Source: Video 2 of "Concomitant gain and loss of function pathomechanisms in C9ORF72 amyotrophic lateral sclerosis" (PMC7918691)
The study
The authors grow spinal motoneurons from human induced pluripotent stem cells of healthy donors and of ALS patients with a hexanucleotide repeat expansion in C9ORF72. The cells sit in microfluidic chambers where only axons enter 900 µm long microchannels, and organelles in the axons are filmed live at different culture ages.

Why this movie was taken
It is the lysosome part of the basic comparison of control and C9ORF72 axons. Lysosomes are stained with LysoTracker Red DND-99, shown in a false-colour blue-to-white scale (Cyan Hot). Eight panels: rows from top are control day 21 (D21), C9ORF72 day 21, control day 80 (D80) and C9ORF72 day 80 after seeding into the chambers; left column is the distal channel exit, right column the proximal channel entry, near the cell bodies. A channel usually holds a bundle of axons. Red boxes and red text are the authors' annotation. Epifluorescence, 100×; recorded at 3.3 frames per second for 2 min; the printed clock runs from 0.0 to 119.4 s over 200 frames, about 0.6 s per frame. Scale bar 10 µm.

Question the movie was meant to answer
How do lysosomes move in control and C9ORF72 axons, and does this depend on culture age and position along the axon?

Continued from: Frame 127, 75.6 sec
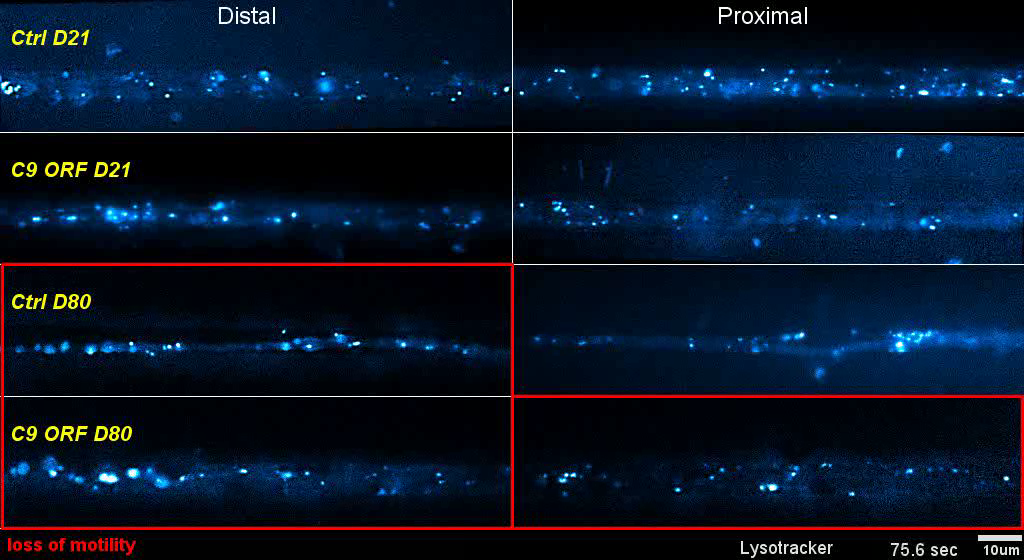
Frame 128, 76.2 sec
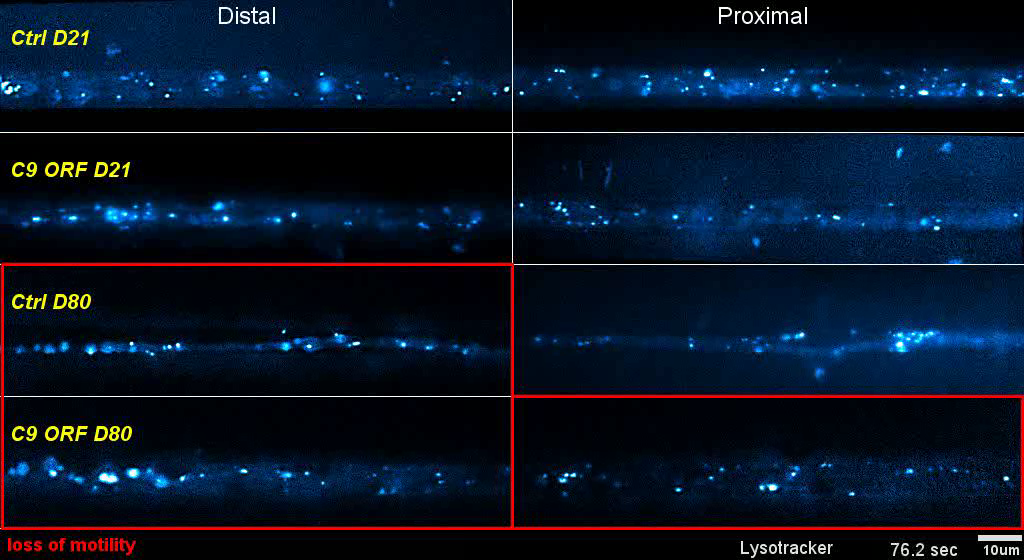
Motor runs continue over this 0.6 s in several axons. In the proximal C9ORF72 day 21 axons, the bright lysosome that pulled away from its fainter neighbour gains somewhat over half a micrometre more, in the same direction and at the same pace as before, while the fainter organelle still stays behind. Two other lysosomes further back in this bundle advance about 1 µm each. In the proximal day 80 control axons, a lysosome on the thin stretch and one beyond the thickening also gain about 1 µm, and single dim lysosomes do so in both distal day 21 bundles. Each follows the direction it was already taking, which makes these real steps rather than jiggling or focus flicker.

The bright lysosomes of the distal C9ORF72 day 21 axons keep their arrangement. The distal day 80 control beads and both C9ORF72 day 80 segments are unchanged, though creeping would not show in so short a time. The dim signal outside the distal control day 21 bundle is lost only because the image edge moved again; lysosomes within the bundle hold their spacing and brightness apart from the dim runners.

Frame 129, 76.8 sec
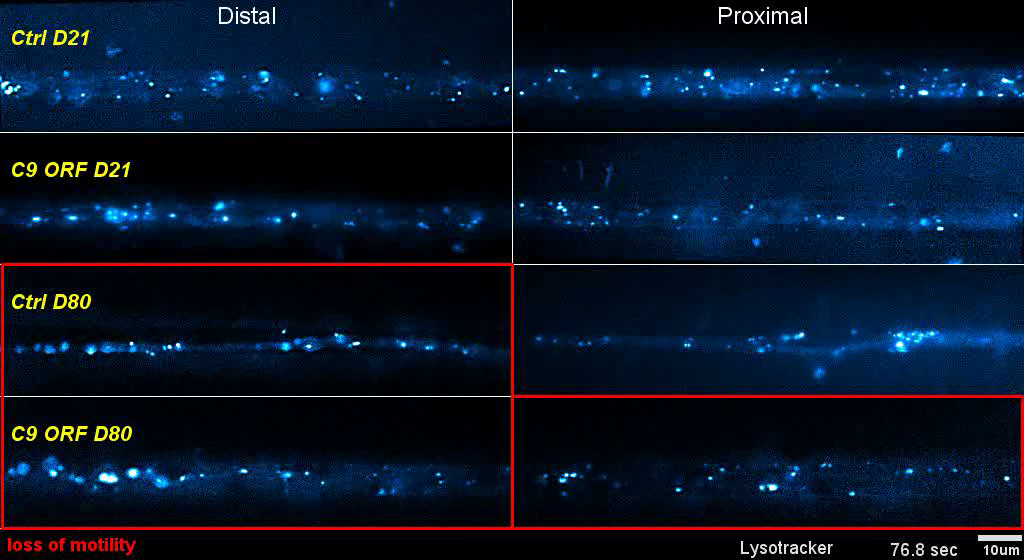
Motors continue the same run in the proximal C9ORF72 day 21 axons: the bright mid-segment lysosome gains another 0.7 µm or so on the fainter organelle that stays behind. Three intervals have now shown displacement in one direction at a similar pace, so this is a processive microtubule run. A second bright lysosome further along has also moved forward by about a micrometre, and dimmer ones in this bundle, in the distal C9ORF72 day 21 bundle and on the thin stretch of the proximal day 80 controls advance the same way.

The movie does not mark which end faces the somas. In this group's standard layout the channel orientation is fixed (PMC6233479); if it applies here, these runs go toward the soma, as most LysoTracker-positive vesicles do in other neurons (PMC12776041, a preprint). By the same layout the dim runs in the distal control day 21 bundle would go toward the axon tip, so either that panel is turned round or its traffic differs.

The bright distal C9ORF72 day 21 lysosomes, the distal day 80 control beads and both C9ORF72 day 80 segments hold their arrangement, which 0.6 s cannot distinguish from pausing. The signal outside the distal control day 21 bundle returns with the image edge, so no organelle moved there.

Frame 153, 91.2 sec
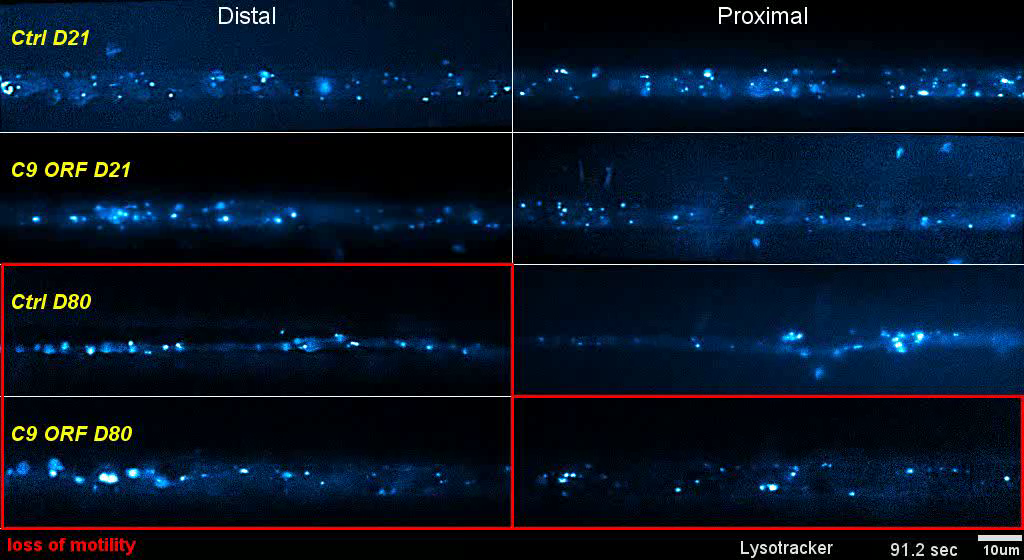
Motors keep traffic flowing in the proximal day 80 control axons. A loose lysosome group on the thin stretch closes about 5 µm over roughly 7 s and comes level with a brighter pair that stays put. Around 86 s a small bright lysosome, probably from this group, leaves and travels along the axon toward the thickening, about 12 µm by 91 s if it is one organelle. That is roughly 2.5 µm/s, among the fastest runs so far and compatible with a processive motor; a second organelle follows more slowly. The pair neither traps every arrival nor blocks the track, so 80 days in culture has not removed transport here.

In the proximal C9ORF72 day 21 axons, the bright mid-segment lysosome adds about 1 µm by 79 s, then pauses for about 12 s and remains acidic, while another bright one further along runs about 7 µm before it too stops. Distal C9ORF72 day 21 axons carry dim lysosomes over 10 to 18 µm at 1.4 µm/s past their fixed bright ones, and the distal control day 21 bundle shows runs of the same order.

In the proximal C9ORF72 day 80 axons the one small mover creeps only about 4 µm, slowing to 0.2 to 0.3 µm/s, and the others stay fixed. A few distal day 80 control lysosomes creep 1 to 2 µm; the distal C9ORF72 bodies only wobble. The proximal contrast between old control and C9ORF72 axons therefore sharpens, but arrest is not complete.

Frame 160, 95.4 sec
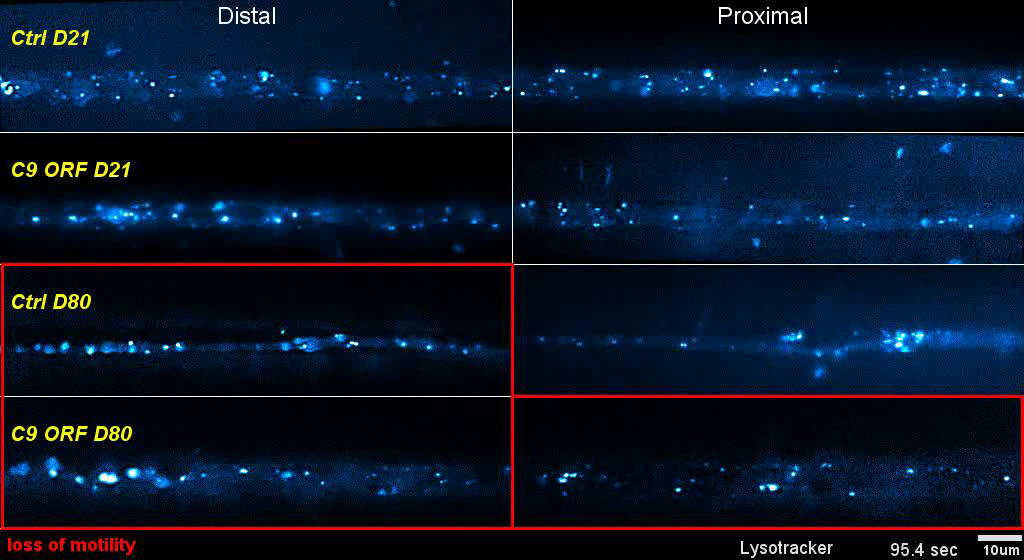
Motors carry the small lysosome in the proximal day 80 control axons on to the thickening, completing the run seen earlier. It covers a further 6 to 7 µm in 4.2 s, advancing in one direction at about 1.5 µm/s, and reaches the edge of the stationary lysosomes there. The outlying organelles it passes barely move, so drift is excluded. Whether it will be captured or pass through is not yet visible. A second organelle follows about 3 µm behind its earlier position at 0.8 µm/s. Further back on the thin stretch, a separate bright lysosome jumps about 4 µm away from the thickening, so traffic is bidirectional, while the brighter pair stays where it was.

In proximal C9ORF72 day 21 axons, a lysosome leaves its stationary neighbour and travels about 4 to 5 µm at roughly 1 µm/s, a fainter one runs about 6 µm near the far end, and the bright mid-segment organelle remains paused. Dim lysosomes in both distal day 21 bundles run at 1 to 2 µm/s among fixed bright ones.

The distal day 80 control beads and both C9ORF72 day 80 segments show no run in these 4 s.

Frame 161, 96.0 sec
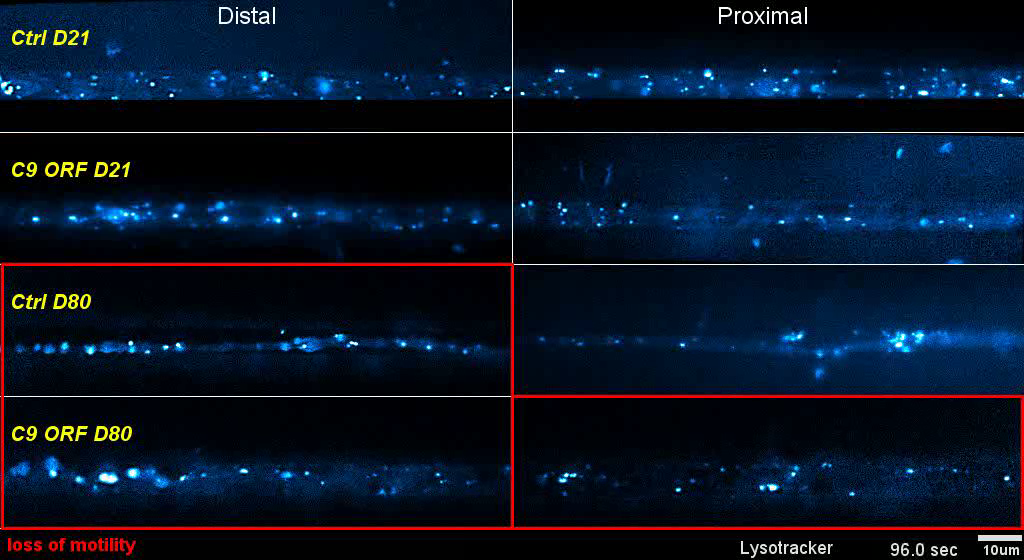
Motor runs continue in the active axons over this 0.6 s. In the distal control day 21 bundle a dim lysosome moves about 1.6 µm, in keeping with its pace of 2.5 µm/s over the last second or two, as it passes a bright one that stays put; the drawn-out look there is probably the two overlapping. In the distal C9ORF72 day 21 axons three dim lysosomes each advance about 1 µm, while their bright neighbours keep their arrangement.

In the proximal day 80 control axons, the lysosome that reached the thickening moves about 1.4 µm further in and merges with the crowd, so capture and passage remain unresolved; a faint one on the thin stretch follows with a smaller step. In the proximal C9ORF72 day 21 axons the lysosome that left its neighbour gains another 0.7 µm, and the bright paused one dims slightly without moving, which focus could explain.

The distal day 80 control beads and both C9ORF72 day 80 segments keep their arrangement, too briefly to add evidence for arrest. The signal beside the distal control day 21 bundle is only cropped by the shifting image edge.

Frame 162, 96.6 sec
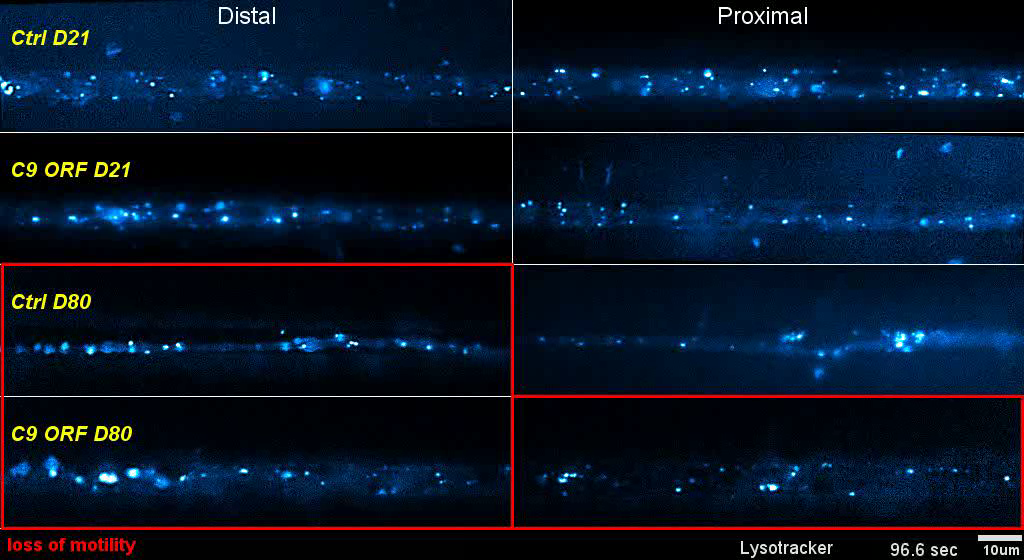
Lysosomes already on the move keep going in the young axons. In the distal control day 21 bundle the fast dim lysosome has now separated from the bright one it overlapped, after a second step of about 1.4 µm in the same direction; its departure probably explains why one of two closely spaced spots there fades while the other stays, without any loss of acidity. The three dim lysosomes in the distal C9ORF72 day 21 axons each gain about 1 µm again, and one in the proximal C9ORF72 day 21 axons continues at about 1 µm/s.

In the proximal day 80 control axons, the crowd at the thickening changes its brightness pattern slightly, but no lysosome visibly emerges on the far side; capture or passage of the recent arrival is still open.

The bright distal C9ORF72 day 21 lysosomes, the distal day 80 control beads and both C9ORF72 day 80 segments keep their spacing, too briefly to inform on arrest. The signal outside the distal control day 21 bundle reappears with the image edge, confirming it was only cropped.

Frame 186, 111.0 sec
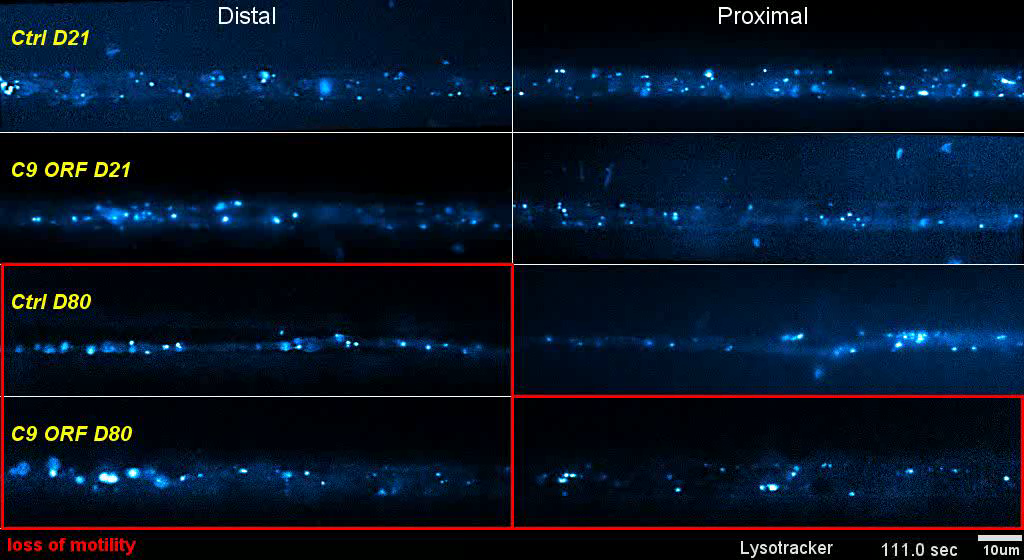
Motors carry lysosomes out of the far side of the thickening in the proximal day 80 control axons, as one did early in the recording, so this site is no dead end. From about 103 s at least two small lysosomes emerge beyond the crowd and travel away from it at roughly 1 to 2 µm/s, one for about 16 µm. The recent arrival may be among them, but its identity was lost in the crowd. Along the thin stretch another lysosome travels some 25 µm toward the thickening, reaching 1.7 µm/s, and one between the pair and the thickening creeps about 7 µm the same way. Pausing followed by release fits better than permanent capture.

In the proximal C9ORF72 day 21 axons, a bright lysosome runs about 15 µm at 1 µm/s to where the paused mid-segment one lies; that one shifts by about 2 µm, and several now gather there, perhaps in different axons of the bundle. Distal C9ORF72 day 21 axons carry dim lysosomes 10 to 14 µm at about 1.2 µm/s, and a brighter one about 8 µm.

In the proximal C9ORF72 day 80 axons the small mover creeps on, about 4 µm at 0.3 µm/s past a fixed bright lysosome; a distal day 80 control lysosome creeps about 2 µm. Nearly all others in these two segments, and the distal C9ORF72 day 80 bodies, stay in place after 111 s, which favours arrest over ordinary pausing for them.

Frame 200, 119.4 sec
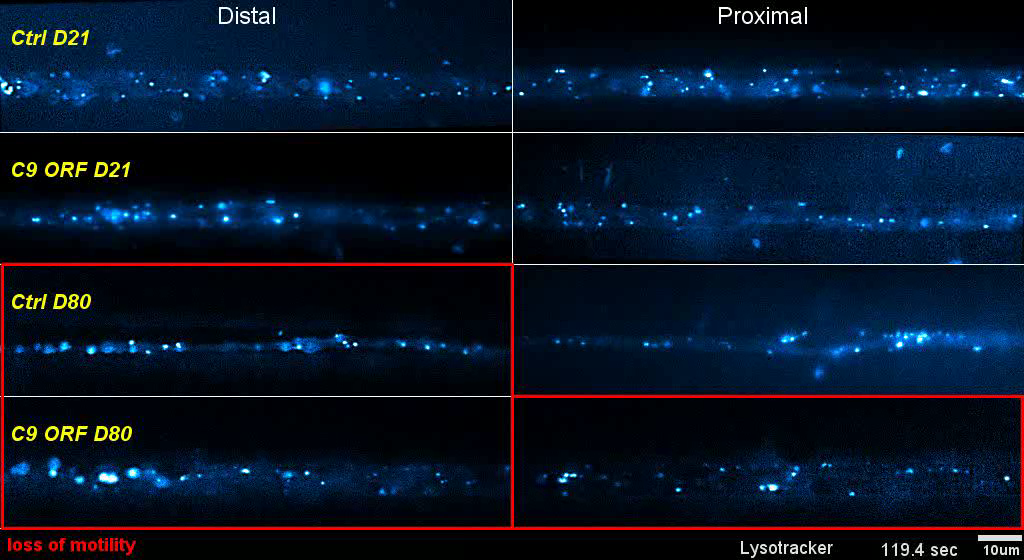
Motors keep trafficking lysosomes to the last frame wherever transport was active. In the proximal day 80 control axons, one runs about 8 µm along the thin stretch toward the thickening by 116 s, then nearly stops. Beyond the thickening, one leaves the field, while another pauses until about 115 s before moving 4 µm to join a stationary neighbour.

In the proximal C9ORF72 day 21 axons, lysosomes leave the crowded zone in opposite directions, each covering about 5 µm in 4 to 5 s. Drift cannot do that, so the young mutant bundle supports bidirectional transport, probably by kinesin and dynein. Both distal day 21 bundles also keep dim lysosomes running at 1 to 2 µm/s.

The distal C9ORF72 day 80 segment finishes with its arrangement preserved. In the proximal one, a single small lysosome has crept about 34 µm in two minutes, always the same way and at about 0.3 µm/s, past neighbours that never moved; its identity is least certain while it paused beside one early on. In the distal day 80 controls a few lysosomes have crept 3 to 6 µm in one shared direction among fixed beads. The authors' boxes therefore hold as a loss of fast runs rather than complete arrest: distal with age, reaching the proximal axon only with C9ORF72. The organelles' persistent acidity points toward motors, tracks or tethering, but the movie cannot identify the fault, and one segment per condition cannot establish generality.

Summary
In these axons, lysosome transport is saltatory: motors probably carry acidic organelles along microtubules for micrometres to tens of micrometres, past neighbours that never move. All four day 21 segments carry traffic throughout, much of it in dim lysosomes running at about 0.5 to 2.5 µm/s, for example about 24 µm through the distal control bundle at 61–71 s. The distal C9ORF72 day 21 axons hold their bright lysosomes still but carry as many runs as the controls. Proximal C9ORF72 day 21 axons move bright lysosomes in both directions.

Proximal day 80 control axons also transport. Lysosomes run into the local thickening at 86–96 s, and others leave it at 15–26 s and again from about 103 s. In contrast, distal day 80 control lysosomes and those at both ends of C9ORF72 day 80 axons show no fast run in two minutes. Arrest is not complete: one small proximal C9ORF72 lysosome creeps about 34 µm at 0.3 µm/s, a few distal control lysosomes creep 3 to 6 µm, and some distal C9ORF72 bodies wobble in place. They stay LysoTracker-positive, so acidity persists where fast movement has failed. The movie shows this state but neither its onset nor its cause.

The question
In these segments, lysosome motility depends on both age and position. Young axons of either genotype transport lysosomes at both ends. At day 80, control axons lose fast runs distally but keep them proximally, whereas C9ORF72 axons lose them at both ends. The mutation therefore seems to extend an age-related distal loss toward the soma. Age-dependent loss of transport has been reported for mitochondria in other C9ORF72 motor neurons (PMC8034861).

The movie answers largely: each of the five active segments shows roughly 30 to 50 run pieces of at least 5 µm in two minutes, the other three none or one. Each condition still has one segment. Direction is less secure. In this group's standard layout (PMC6233479) most runs would go toward the soma, except in the distal control day 21 bundle, where they would go toward the tip; the movie does not mark the soma.

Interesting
First, the surviving movement at day 80 is slow rather than rare and fast. The proximal C9ORF72 creeper and the distal control creepers advance at 0.05 to 0.4 µm/s, each in one direction, among fixed neighbours. This is certain for position, less so for mechanism: a motor working against drag, few engaged motors, or slow carriage with other axonal material could all do it. Longer recordings with a microtubule label and motor inhibitors would separate these.

Second, the proximal day 80 control thickening may be a way station: lysosomes arrive, mingle, and others leave. It could be an axonal swelling or a place where axons cross. Exchange is fairly certain; passage of the same organelle is not. Photoactivating single lysosomes, with a membrane label, would test this.

Third, the arrested lysosomes remain acidic. Because proton pumping needs ATP, complete local energy failure is unlikely, leaving motors, adaptors, tracks or tethering as candidates. In the paper's companion MitoTracker movie, mitochondria also lose their runs in the same three conditions, which favours a shared fault over a lysosome-specific one; in other work, arginine-rich dipeptide repeats from the expansion impede microtubule motors (PMC8034861). That would not explain the distal loss in old controls. LysoTracker is not a quantitative pH probe, so ratiometric pH and ATP sensors, plus motor recruitment to lysosomes, are needed. The large acidic bodies in distal C9ORF72 day 80 axons are the brightest among the day 80 segments, but distal controls of that age also hold bodies of about 2 µm, so a link to the mutation is unproven.

